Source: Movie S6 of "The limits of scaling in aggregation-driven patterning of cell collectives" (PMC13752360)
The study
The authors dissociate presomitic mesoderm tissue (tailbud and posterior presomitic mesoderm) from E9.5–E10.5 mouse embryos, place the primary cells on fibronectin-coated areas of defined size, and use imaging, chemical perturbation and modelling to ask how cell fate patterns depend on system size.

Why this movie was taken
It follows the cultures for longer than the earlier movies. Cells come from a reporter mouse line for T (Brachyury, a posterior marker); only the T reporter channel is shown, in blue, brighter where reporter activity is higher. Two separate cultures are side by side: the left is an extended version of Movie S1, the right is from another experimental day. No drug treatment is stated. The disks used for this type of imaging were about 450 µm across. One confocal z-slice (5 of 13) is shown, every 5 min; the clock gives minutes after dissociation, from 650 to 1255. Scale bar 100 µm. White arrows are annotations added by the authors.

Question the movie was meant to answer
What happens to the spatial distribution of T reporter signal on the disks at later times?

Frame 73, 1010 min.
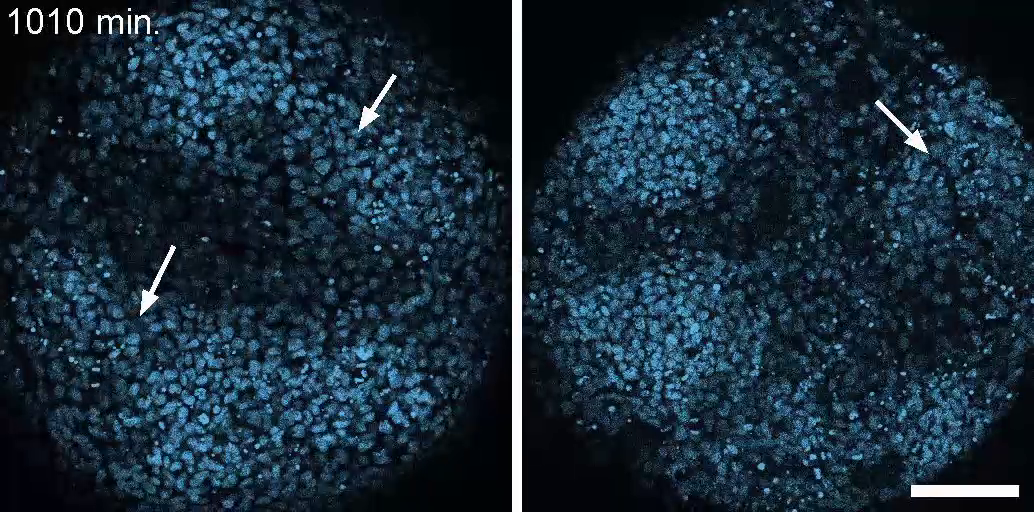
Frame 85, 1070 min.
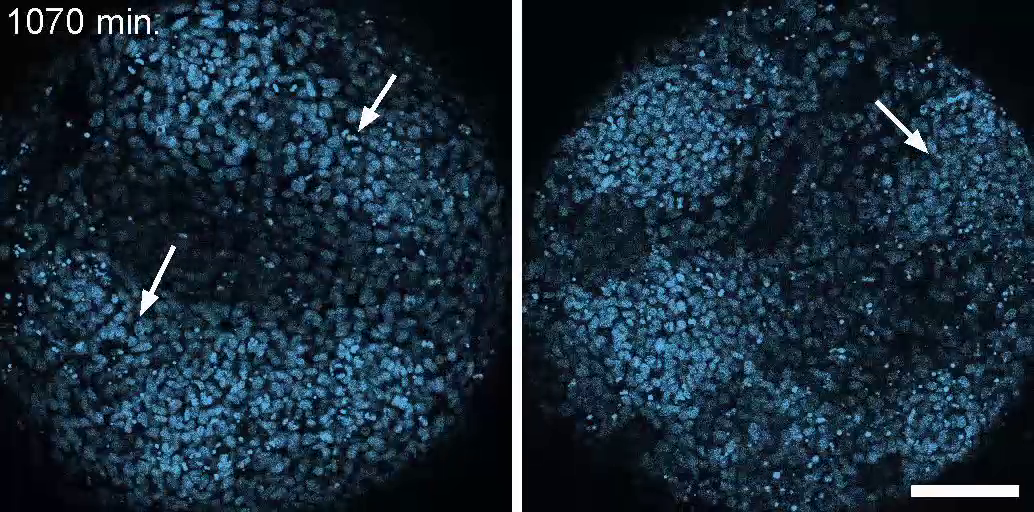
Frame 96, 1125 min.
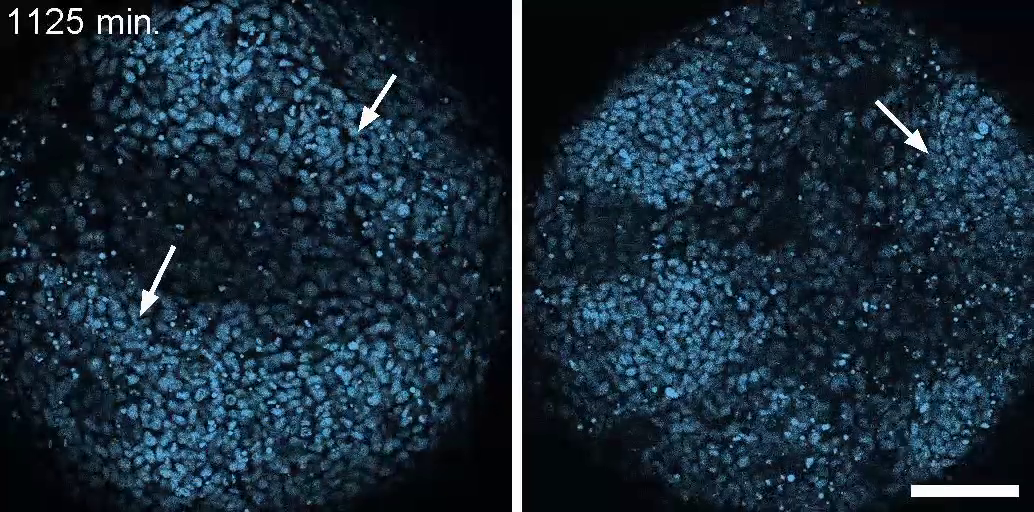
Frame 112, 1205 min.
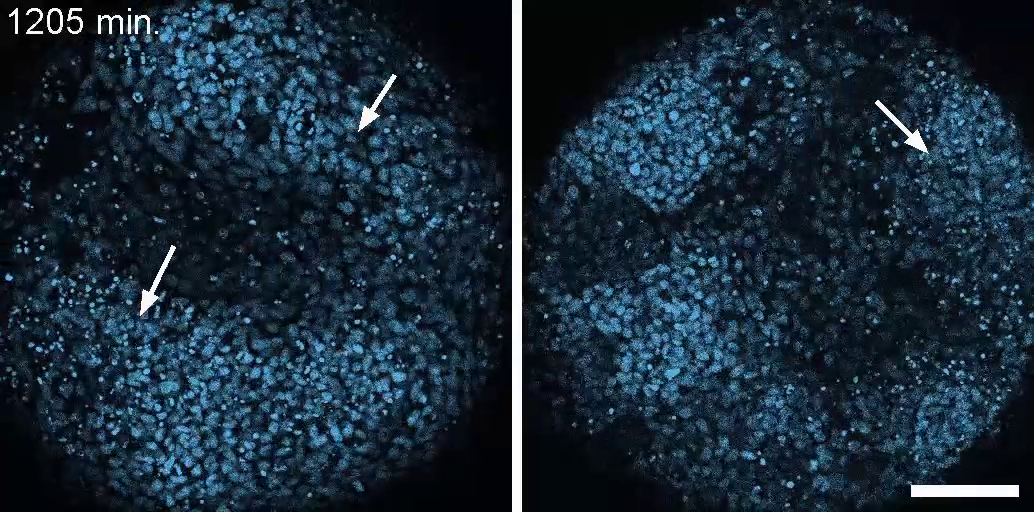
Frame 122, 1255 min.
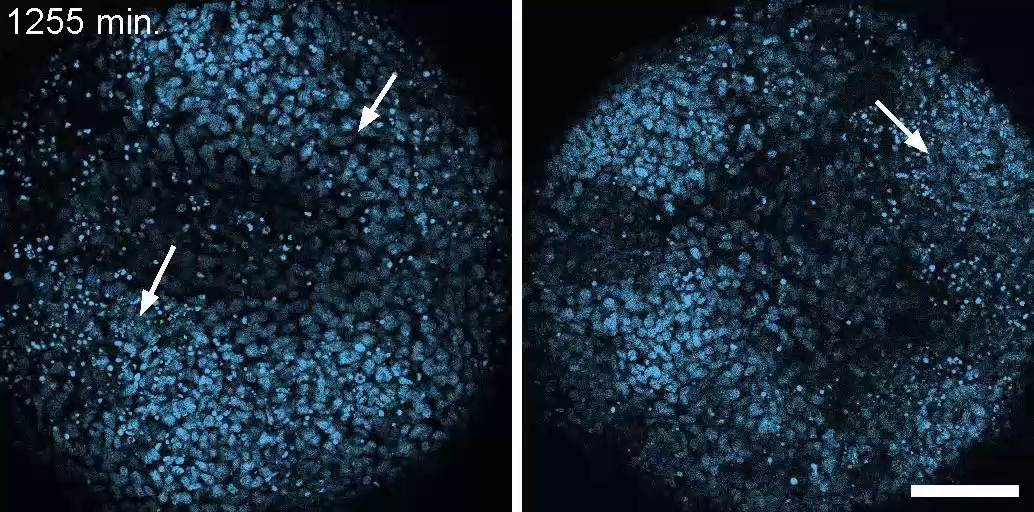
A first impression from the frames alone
Two close T-high domains keep apart, and a sharp border with a dark gap forms between them. Seen: the two domains come within several cell widths but never join. The corridor loses signal, and around 1200–1205 min the domain farther from the scale bar has an unusually straight-sided, wedge-like outline with a dark nucleus-poor pocket at its tip. At 1235 min some elongated nuclei lie along its border; by 1255 min the tip has rounded back. Elsewhere on the disks, similar neighbours merge. Inference: the gap may be an actively maintained boundary (repulsion or a tensed border, as at somite boundaries in embryos) or a zone where T is inhibited, rather than a failed contact.

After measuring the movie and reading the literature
Two neighbouring tail-like cell clusters stay separate
On one culture disk, one pair of posterior-like (T-high) mouse cell clusters about 190 µm apart did not merge and the strip between them dimmed; none of 32 similar pairs in another movie joined either, though that movie ends about five hours earlier, and whether anything actively holds them apart is untested.

Dissociated presomitic cells re-form several T-high, posterior-like clusters on a disk. The paper uses this movie to show that some clusters later join. The first reader pointed to one pair on the right disk that does not, and suggested an active boundary. No test of that cause can be run on this movie: one reporter, one slice, no marker, no ablation.

What is seen, in one pair, holds. Measured as the weakest T signal on the best path between two clusters, 3 of 3 arrowed pairs fill in (0.35 to 0.99, 0.54 to 0.90, 0.40 to 0.71) while the claimed pair goes from 0.42 to 0.15. The corridor dims by almost half while the clusters brighten, so bleaching does not explain it. Dim nuclei occupy it. The reader missed a partial bridge at 1025-1105 min that then thins. The edges come to about 46 µm, then part to about 67 µm as a nucleus-poor pocket opens.

The 'sharp, unusually straight' border is not exceptional. Straight stretches reach 62 µm; other borders reach 69 µm. At frame 112, 47% of other border stretches are as steep; at its steepest, frame 116, 12% are. During the parting both clusters drift the same way, rather than recoiling from each other.

Staying apart repeats. In the large-well movie, 0 of 32 pairs with a similar spacing and starting trough joined. Two limits count against leaning on this: that movie ends near 955 min, when the left-disk arrowed pairs had also reached only about 0.6, and strong deepening is a minority there, 11 of 32 by more than 0.15. The claimed pair lies at the deep end.

The best explanation, about 65%, is that clusters near their natural spacing persist and cells between them lose T as fates diverge. The paper reports the spacing, the late spread of T, and multispot states as long-lived transients; a 2016 paper shows spaced foci with T at the centre and Mesp2 at the periphery. Corridor cells were not tracked, so loss of T versus cell exchange is inferred. My run of an attraction model was inconclusive, since it missed both the deepening and the observed merger.

An active boundary, about 15%, is not excluded: the failed bridge and late pocket fit it, but so do shape fluctuation and a height change in one slice of 13. Other z-slices, the H2B channel and staining for Mesp2, EphA4, fibronectin and F-actin would decide. Figures and SI were not available and remain unchecked.

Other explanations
1. Actively maintained boundary (Eph/ephrin repulsion, tensed or epithelialising border), about 15%. FOR: partial bridge that fails, late nucleus-poor pocket, edge steepest when the pocket opens. AGAINST: steepness and straightness stay within the range of other borders; during parting (frames 114-122) the two domains do not recoil from each other: upper bulk -0.148±0.041 and lower bulk -0.117±0.057 µm/min, both towards the top of the image, 8 steps. Decisive markers or ablation: not run, cannot be run here.
2. Local z/height or focus change for the pocket, about 30% for the pocket alone, <10% for the whole corridor. FOR: one slice of 13. AGAINST for the corridor: dim nuclei resolved there for hours.
3. Inhibition of T in the corridor by the neighbouring domains, about 10%. FOR: selective dimming. AGAINST: not separable from ordinary loss of T away from spot centres; no perturbation.
4. Bleaching or display scaling, <3%: domains brighten while the corridor dims; no duplicate frames.

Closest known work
Nearest opened: PMC13752360 (source, main text): same system; persistent multispot patterns, late spread of T, mergers. Left as new: only the time course of one non-merging pair (partial bridge, approach then parting, late pocket).
PMC4752819 (Tsiairis & Aulehla 2016, passages opened): re-aggregated PSM gives 4-5 spaced foci, minimum 100 µm, mean 242±70 µm, T highest at centres, Mesp2 up at the periphery. Same: separate T-high foci with more anterior cells around them. Differs: the passages read give no trough time course or border shape.
PMC13752376 (passages opened): gastruloids on laminin keep several T poles, 'likely because adhesion to the substrate constrains' merging. Differs: ES-derived, outward streams.
PMC10858835 (passages opened): twin peaks in an aggregation-diffusion model can be arbitrarily long-lived transients. Theory, 1D.
PMC5537356, PMC4172438 (abstracts only, not opened): ephrin/Eph separation of ectoderm and mesoderm, not of two T-high domains.

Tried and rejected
Straight-border claim: not exceptional; a first chord measure was dominated by the disk rim and dropped. Attraction-model run from the 650-675 min T field (density scaling and packing limit were my guesses): claimed pair stays apart for 600 min (0.35-0.54) but does not deepen to 0.15, and the right-disk merger is not reproduced (0.22-0.27); inconclusive. First S4 analysis had a wrong scale, replaced. Optical flow returned nothing; replaced by block matching. Withdrawn from my first draft: that most pairs at this spacing deepen, and that merging pairs are the minority overall; S4 ends too early for the second.

